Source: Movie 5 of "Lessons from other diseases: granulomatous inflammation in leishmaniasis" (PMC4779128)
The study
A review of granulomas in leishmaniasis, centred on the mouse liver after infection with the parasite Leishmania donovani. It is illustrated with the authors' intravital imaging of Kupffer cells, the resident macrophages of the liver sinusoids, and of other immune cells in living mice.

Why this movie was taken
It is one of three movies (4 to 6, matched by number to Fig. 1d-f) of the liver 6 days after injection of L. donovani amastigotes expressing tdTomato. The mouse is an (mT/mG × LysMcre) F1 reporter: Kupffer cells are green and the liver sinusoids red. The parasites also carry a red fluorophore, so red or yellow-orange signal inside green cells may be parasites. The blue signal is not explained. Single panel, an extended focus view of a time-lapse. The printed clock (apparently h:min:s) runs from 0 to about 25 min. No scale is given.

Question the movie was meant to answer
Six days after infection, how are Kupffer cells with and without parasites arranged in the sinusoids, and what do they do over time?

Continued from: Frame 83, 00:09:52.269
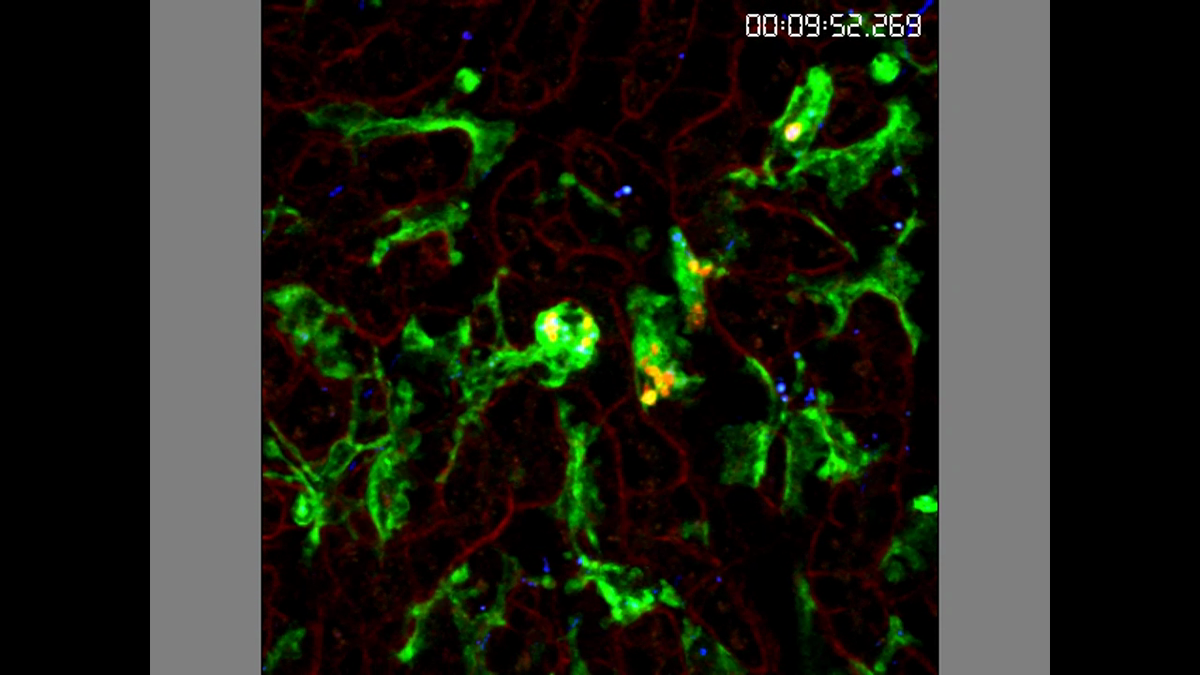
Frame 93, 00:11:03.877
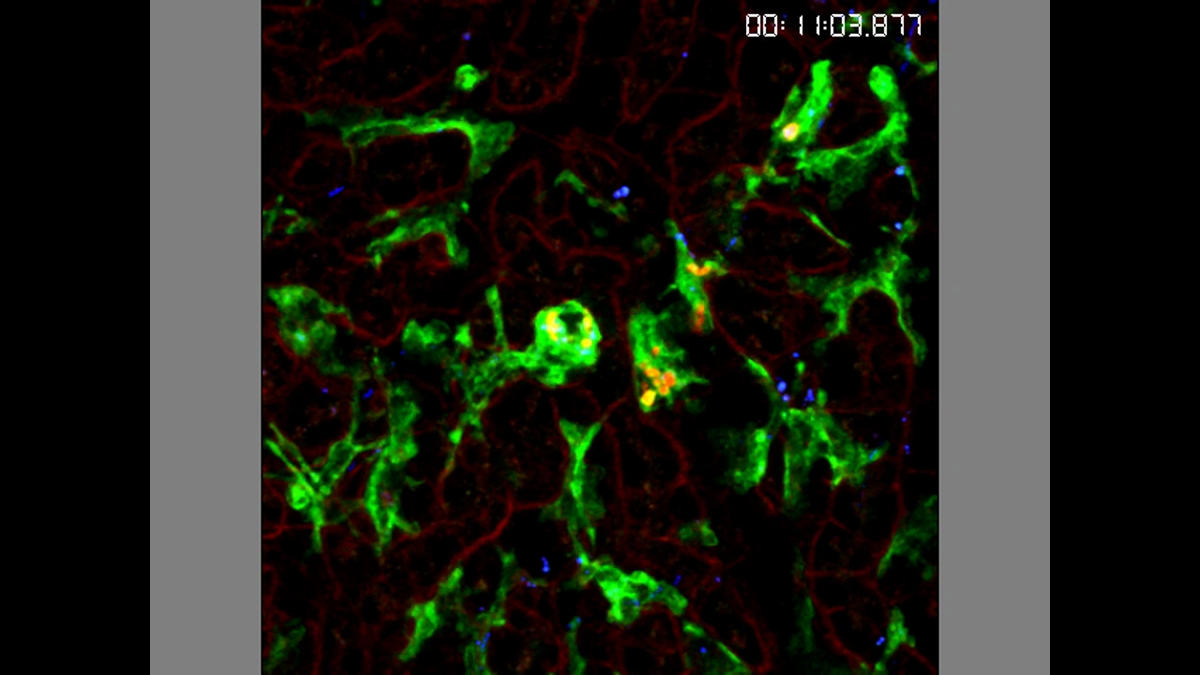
The roaming GFP cells still come and go while the Kupffer cells hold their sinusoids. The rounded cell near the single-deposit Kupffer cell stays spherical for most of the interval, then elongates and joins the tip of a branched cell without obvious parasites. It may have adhered there, or that cell may have reached up around it; fusion or uptake cannot be told from overlap. A bright body at the field's edge disappears within one sampling step, probably carried off by blood. The cell that left a Kupffer cell's bend still lingers, now with an irregular outline.

The rounded loaded cell, mostly quiet until now, opens a larger dark pocket in its upper part, and its tdTomato bodies line the rim. The pocket persists, so an enlarging vacuole is possible, although the unlabelled nucleus or a fold turning into view would also look dark.

The elongated loaded cell spreads pointed edges around its grouped parasites. The unloaded cell below the rounded one gathers its upper sheet into a fork.

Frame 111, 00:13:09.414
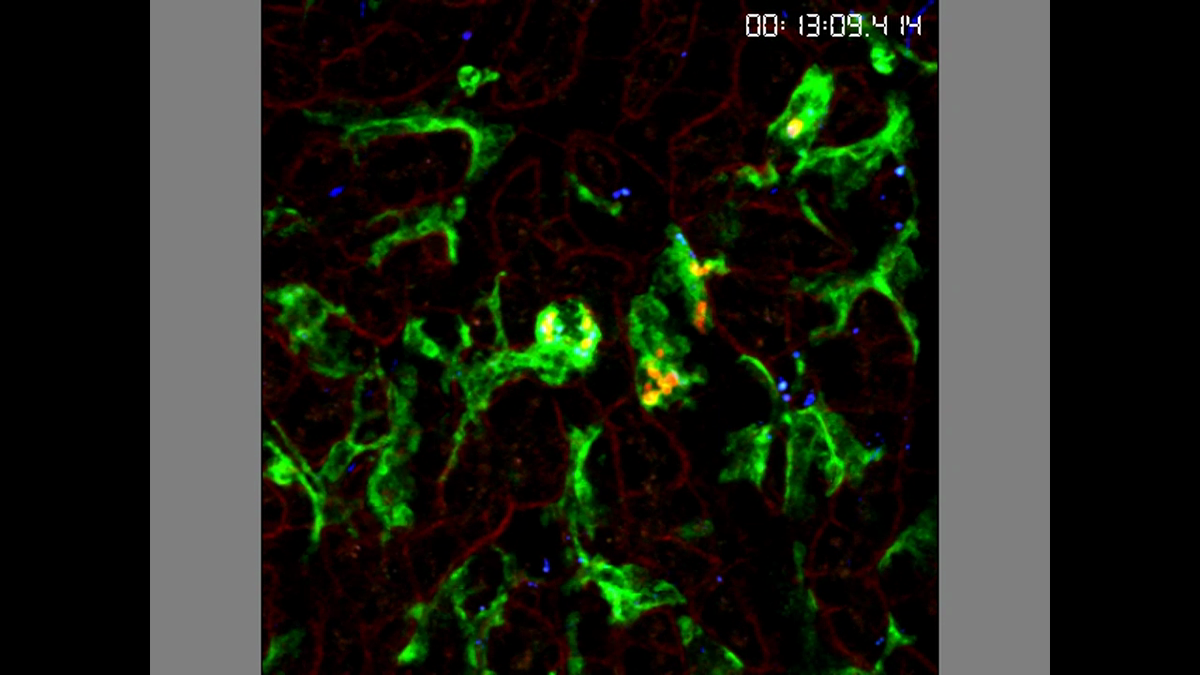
Two loaded Kupffer cells extend membrane toward each other without moving their parasites. The elongated one first draws back its upper sheet, then within one sampling step pushes up a rounded, thin-rimmed lobe that persists and fills. Its tdTomato bodies stay grouped at the other end. The smaller loaded cell broadens on the facing side, so their margins nearly meet, as they also did around nine minutes. This is probably ruffling or blebbing along a shared sinusoid; attraction between infected cells, or parasite transfer, is not shown.

The body that joined the branched cell near the single-deposit cell comes away as a separate sphere, leaving a shortened arm. This favours temporary adhesion of a leukocyte over fusion or uptake, although a pinched-off tip would look similar. The cell that left a Kupffer cell's bend becomes lobed and extends a projection without travelling far.

The single-deposit cell again closes its gap. The rounded cell's large dark pocket spreads up to its upper margin and seems to open there, while its tdTomato bodies still flank it. That fits a space between membrane folds better than an enlarging vacuole.

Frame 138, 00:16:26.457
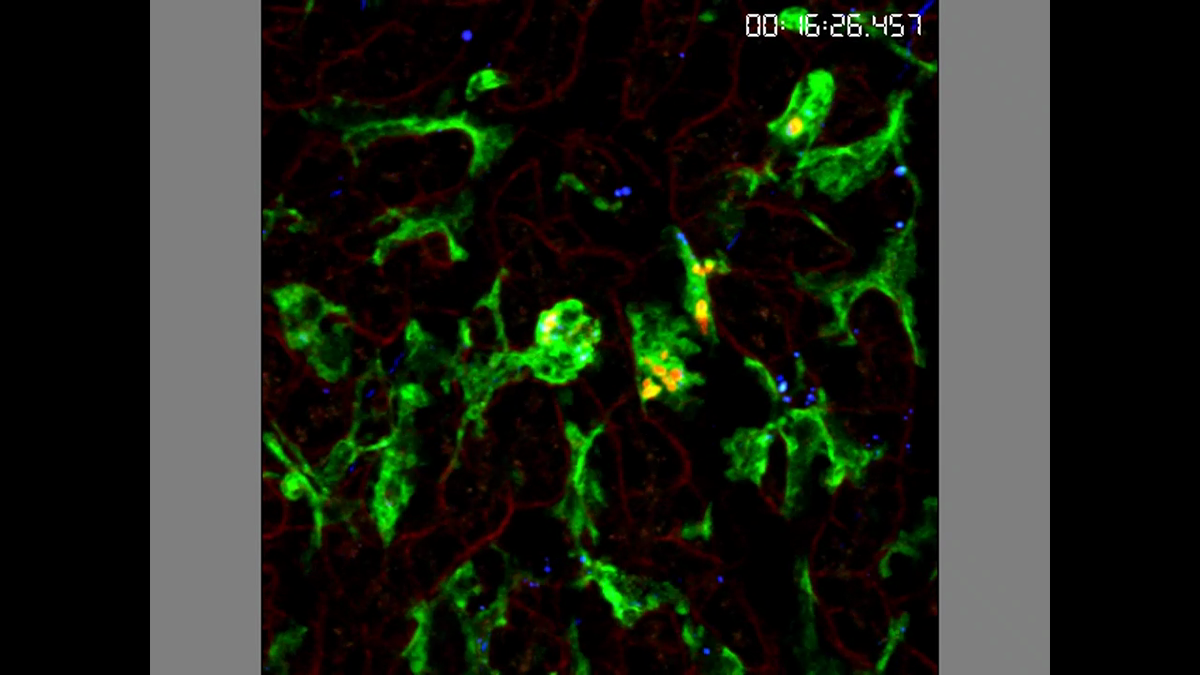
A rounded GFP cell now patrols past a parasite-loaded Kupffer cell without stopping. The sphere that left the branched cell moves step by step around the upper end of the single-deposit cell and beyond it. Such slow, sustained travel supports a crawling LysM-lineage leukocyte over a pinched-off tip, and gives no evidence of homing to parasites. The cell that left a Kupffer cell's bend smooths from a lobed to an oval, then elongated form, with only a small shift, as a lingering leukocyte might.

The elongated loaded cell's lobe collapses into a broad, ragged sheet, whose thin edge sweeps against the smaller loaded cell between about 14:40 and 16 min and then leaves only a narrow gap. The smaller one narrows to a strip. Their tdTomato bodies stay apart, so this is probably ordinary reversible ruffling. The smaller cell's lower deposit brightens while sinusoid tdTomato fades, so a vacuole is probably moving into the imaged depth; growth would be much slower.

In the rounded cell, GFP membrane fills the dark pocket late in the interval, leaving small vacuole-like spaces, and its tdTomato bodies become weaker. Movement in depth, added to general fading of tdTomato, is likelier than parasite killing this fast.

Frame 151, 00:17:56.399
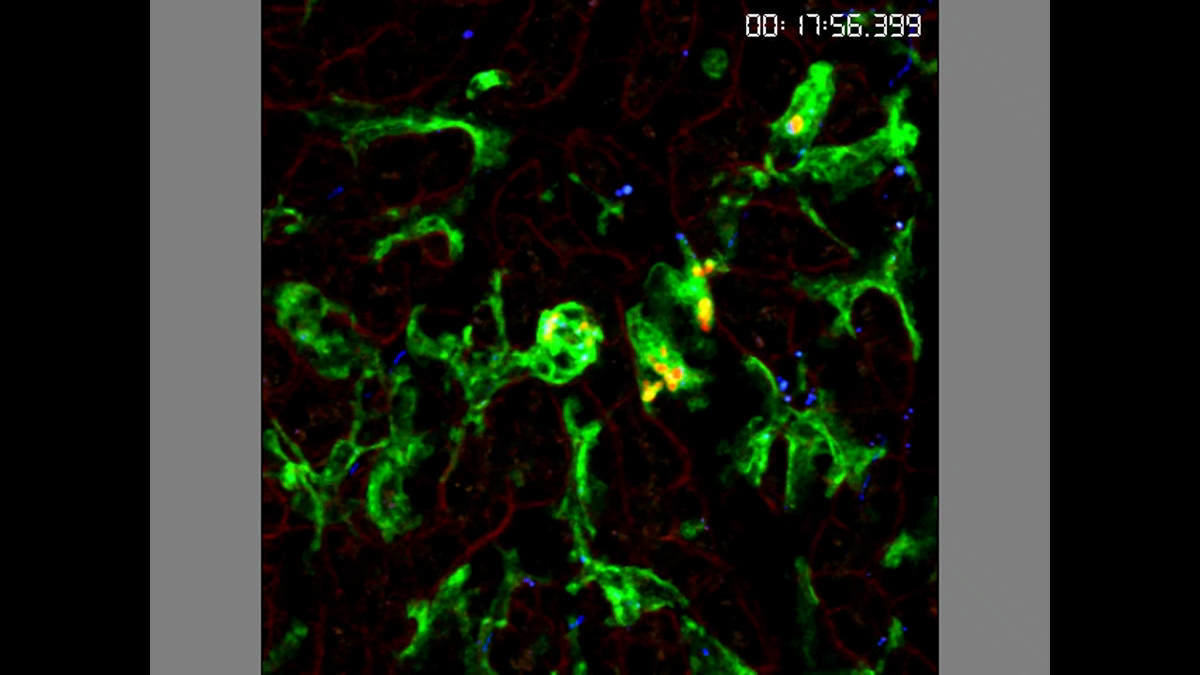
A smaller loaded Kupffer cell now reaches toward its elongated, loaded neighbour. From about halfway through the interval, its narrow strip swells into a rounded, thin-rimmed lobe, while its tdTomato deposits stay along the opposite edge. The neighbour meanwhile gathers its ragged sheet into a smoother taper around grouped parasites. Their repeated approach fits reversible protrusion; transfer of parasites is not shown.

In the rounded cell, dark pockets reopen between bands of GFP membrane and the tdTomato bodies become slightly clearer, which supports movement in depth over parasite killing. The unloaded cell below extends one arm of its fork toward it without evident contact.

A rounded GFP body meets the upper tip of the single-deposit cell for two time points, then leaves that site. In the same step a lobed GFP knob appears on the nearby branched cell, so the visitor may have moved from a loaded cell to an unloaded one, though a second arrival would look the same. Brief contact does not establish homing. Another, dimmer rounded cell appears nearby and advances in small steps, as a crawling leukocyte would. The cell that left a Kupffer cell's bend still lingers.

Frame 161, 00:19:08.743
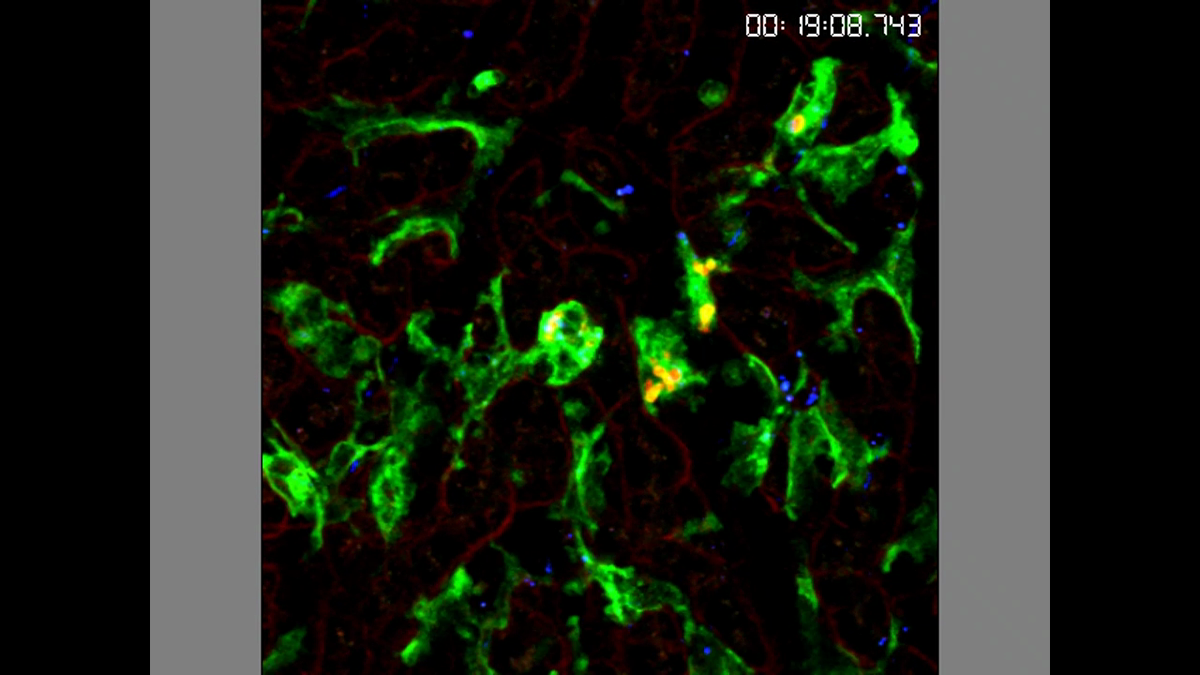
The two neighbouring loaded Kupffer cells pull apart again, another round of reversible protrusion with no visible parasite transfer. The smaller one withdraws its rounded lobe within about half a minute, leaving a strip around its tdTomato deposits, while the elongated one spreads its taper into a ragged sheet around a still-grouped cluster. In the rounded cell, a pocket at the lower margin appears to open outward, leaving a notch. That pocket at least was probably enclosed by a membrane fold rather than being a parasite vacuole.

At the field's edge, a large, bright GFP body first shows cut off by the border at 18:32, then within one step lies over the branched cell and the small sphere parked there since about seven minutes. It becomes rimmed around darker spaces. Its entry from outside, with an abrupt gain in GFP signal, favours a second cell crawling in over a ruffled sheet of the resident.

The GFP knob on the branched cell near the single-deposit cell rounds up and stays, a visitor settled on a cell without obvious parasites. The dim rounded cell advances early, then pauses in its sinusoid, as crawling leukocytes often do. The cell that left a Kupffer cell's bend still lingers. None gathers at a loaded cell.

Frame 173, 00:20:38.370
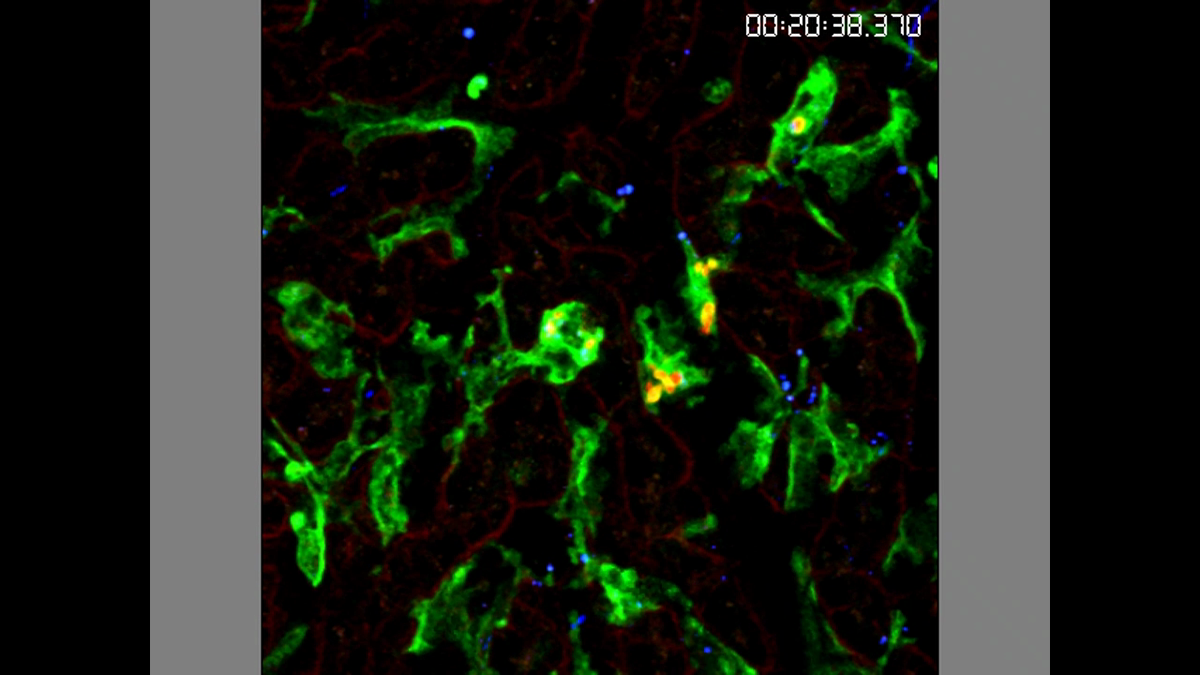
One large GFP cell is crawling along a sinusoid past a resident cell. The body that came in at the field's edge narrows into an elongated, rimmed form and advances in fairly steady steps along the branched cell's process, finally passing beyond where that process had ended. A rounded knob follows it from the border at the same pace, carrying a compact particle of the unexplained third signal from about 19:44. The resident cell had no lasting particle like this. This supports a polarised second cell with cargo in its trailing end, probably a monocyte-derived or mobile macrophage; a mobile Kupffer cell is possible. The small sphere it passed stays behind on the branched cell. The crawling cell carries no obvious tdTomato bodies and does not approach a loaded cell.

At the opposite edge, the knob on the branched cell disappears after about two minutes' stay, and in the same step a bright rounded body appears at the border, nearly gone by the end; perhaps a leukocyte crawled off and left. The cell that left a Kupffer cell's bend becomes bilobed but still lingers, and the dim one stays nearly in place.

The elongated loaded cell's upper margin meets the smaller loaded cell early, then retracts and opens a gap, while its parasites remain grouped.

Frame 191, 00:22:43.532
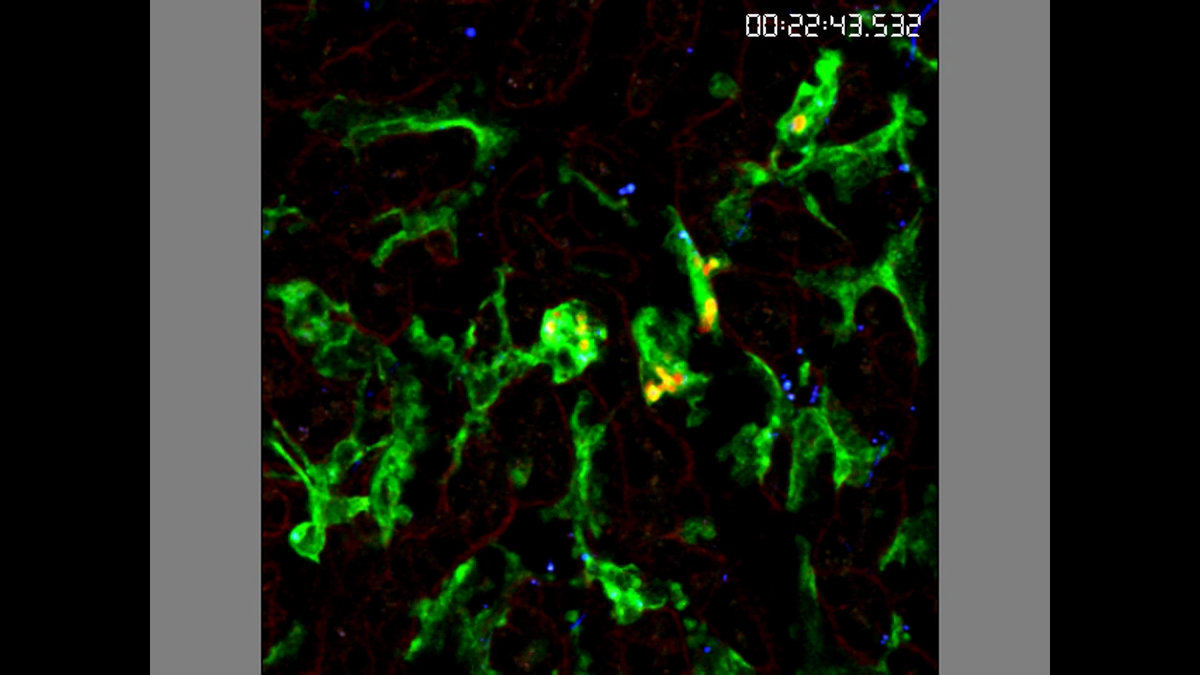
The large GFP cell crawling past the branched cell stops and turns back. Its lower end lengthens a little further, thins, then draws up over the last minute into a short rounded tip, with the particle of the third signal still in its knob. Meanwhile the branched cell's faint side arm fills with bright-rimmed GFP and broadens until it meets the neighbouring Kupffer cell. A mobile macrophage redirecting into a side vessel would do both at once. Because the membranes overlap, a probing protrusion of the resident cell cannot be excluded, but the entry from the field's edge with its own cargo argues against it. The small sphere left beside the junction shrinks and is lost, after about 16 minutes in view.

The long-lingering cell that left a Kupffer cell's bend shrinks and dims over about a minute, then disappears, perhaps crawling out of the imaged depth; abrupt detachment should look faster. A bright sphere passes near the branched processes of the rounded loaded cell for two time points, moving between them, and is gone without touching the loaded body.

The elongated loaded cell closes its gap around grouped parasites, and the smaller loaded one extends a taper along its vessel. The single-deposit cell forms a loop at its end nearest a branched neighbour. No cells gather around them.

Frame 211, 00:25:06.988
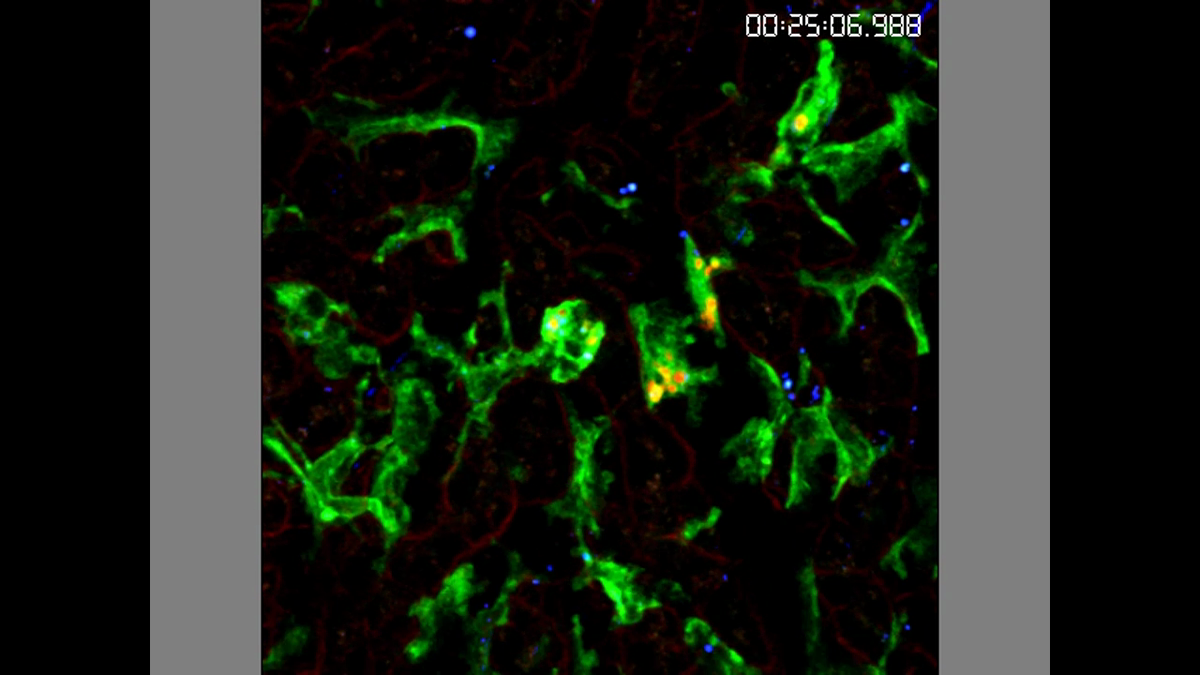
The large GFP cell that had turned back settles at the junction of the branched Kupffer cell and its side arm. Its rounded tip draws up over about a minute and a half, bringing the particle of the third signal with it, and a rimmed GFP body remains in the side arm against the neighbour. This fits a mobile macrophage lodging between two residents; where one membrane ends and the next begins cannot be seen, so a resident protrusion drawing back is still possible. The neighbour, with no obvious parasites, spreads a faint, thin sheet at its upper end, then gathers it into a thick-rimmed lobe. This fits lamellar ruffling that briefly enlarges the membrane exposed to blood.

Loaded cells remodel too. The elongated one spreads around parasites that stay at one end, the smaller one shortens its upper taper, and the single-deposit cell loses its loop. Dark pockets widen in the rounded cell; its tdTomato bodies remain, though weaker than at the start, as sinusoid tdTomato also is.

Across 25 minutes, loaded and unloaded Kupffer cells mostly stay put while reshaping, and visiting GFP cells do not accumulate around parasites. Granuloma assembly, if under way at these cells, is slower than this movie.

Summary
Kupffer cells hold fixed positions in the sinusoids while their surfaces change within tens of seconds, like the lamellipodial "sampling" of blood described in other livers (PMC7527534). At 0:00 most GFP cells, stretched or branched, lack obvious tdTomato bodies, while a few, including one rounded and one elongated cell, carry clusters that are probably amastigotes. Through 25:07 both kinds stay put. The elongated loaded cell repeatedly switches between sheets and tapers with its parasites grouped at one end. Its thin margins meet or nearly meet those of a smaller loaded neighbour many times, for example near 9, 16 and 19:30, without visible parasite transfer. Rounded GFP bodies, probably LysM-lineage leukocytes, come and go with very different stays: one to two minutes for a group near the lower edge (7:46 to 9:16), about five for spheres on two branched cells, and about 16 for two that crawled slowly and then lingered. One passes a loaded cell between 13 and 16 min. From 18:32 a larger GFP cell enters from the field's edge, crawls past a branched Kupffer cell with a particle in its trailing knob, turns back near 22 min and settles at a side arm. No granuloma assembles in this field.

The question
Loaded and apparently parasite-free Kupffer cells are interspersed in the same sinusoidal network, and the load is very uneven (0:00). Unloaded cells are mostly elongated or branched; loaded cells range from rounded to elongated. Both remain in place and reshape reversibly (compare 0:00, 9:52, 17:56 and 25:07). The rounded loaded cell changes its outline least: about 94% of it overlaps from one time point to the next, against 72 to 85% in ten other cells or cell parts, loaded ones included. It stays joined to branched GFP processes throughout, but visiting cells do not accumulate around any loaded cell. The movie answers clearly for position and short-term behaviour, but only partly overall: few cells are loaded, dim parasites could be missed as tdTomato fades, and this is one field. Companion movies 4 and 6 of the same set show large compact GFP masses containing tdTomato, so the lack of a granuloma here describes these cells and not the stage of infection.

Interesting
First, the elongated cell's parasites stay grouped while its other end remodels. The cell may hold its vacuoles near the nucleus or an adhesion site. I am confident of the grouping, unsure of the cause; labelling nucleus, microtubules and lysosomes, then disrupting microtubules, would test it. In its smaller neighbour, one tdTomato deposit instead brightens severalfold by 17 min, probably a vacuole moving into the imaged depth, because multiplication would be slower.

Second, mobile GFP cells pause on Kupffer cells without visible parasites as well as passing loaded ones. Brief adhesion may be general inflammatory surveillance rather than homing. I am moderately confident that several are leukocytes, and that the large cell entering at 18:32 is a second cell rather than a resident's extension; mobile as well as sessile Kupffer cells have been proposed (PMC2837408). I am less sure about the absence of homing. Ly6G, Ly6C and Kupffer-specific labelling, contact times in many fields and uninfected controls would test these.

Third, the heavily loaded rounded cell keeps its outline and its contact with branched processes while internal dark pockets open and close. Two pockets seem to open at its margin, so some are folds and not parasite vacuoles. Heavy load might stiffen the cell, but the elongated loaded cell is as changeable as unloaded ones, so load alone is unlikely to explain it; or the contact might be an early granuloma nucleus. This is one cell, so my confidence is low; three-dimensional imaging over hours, relating parasite number to shape and later clustering, would test it.

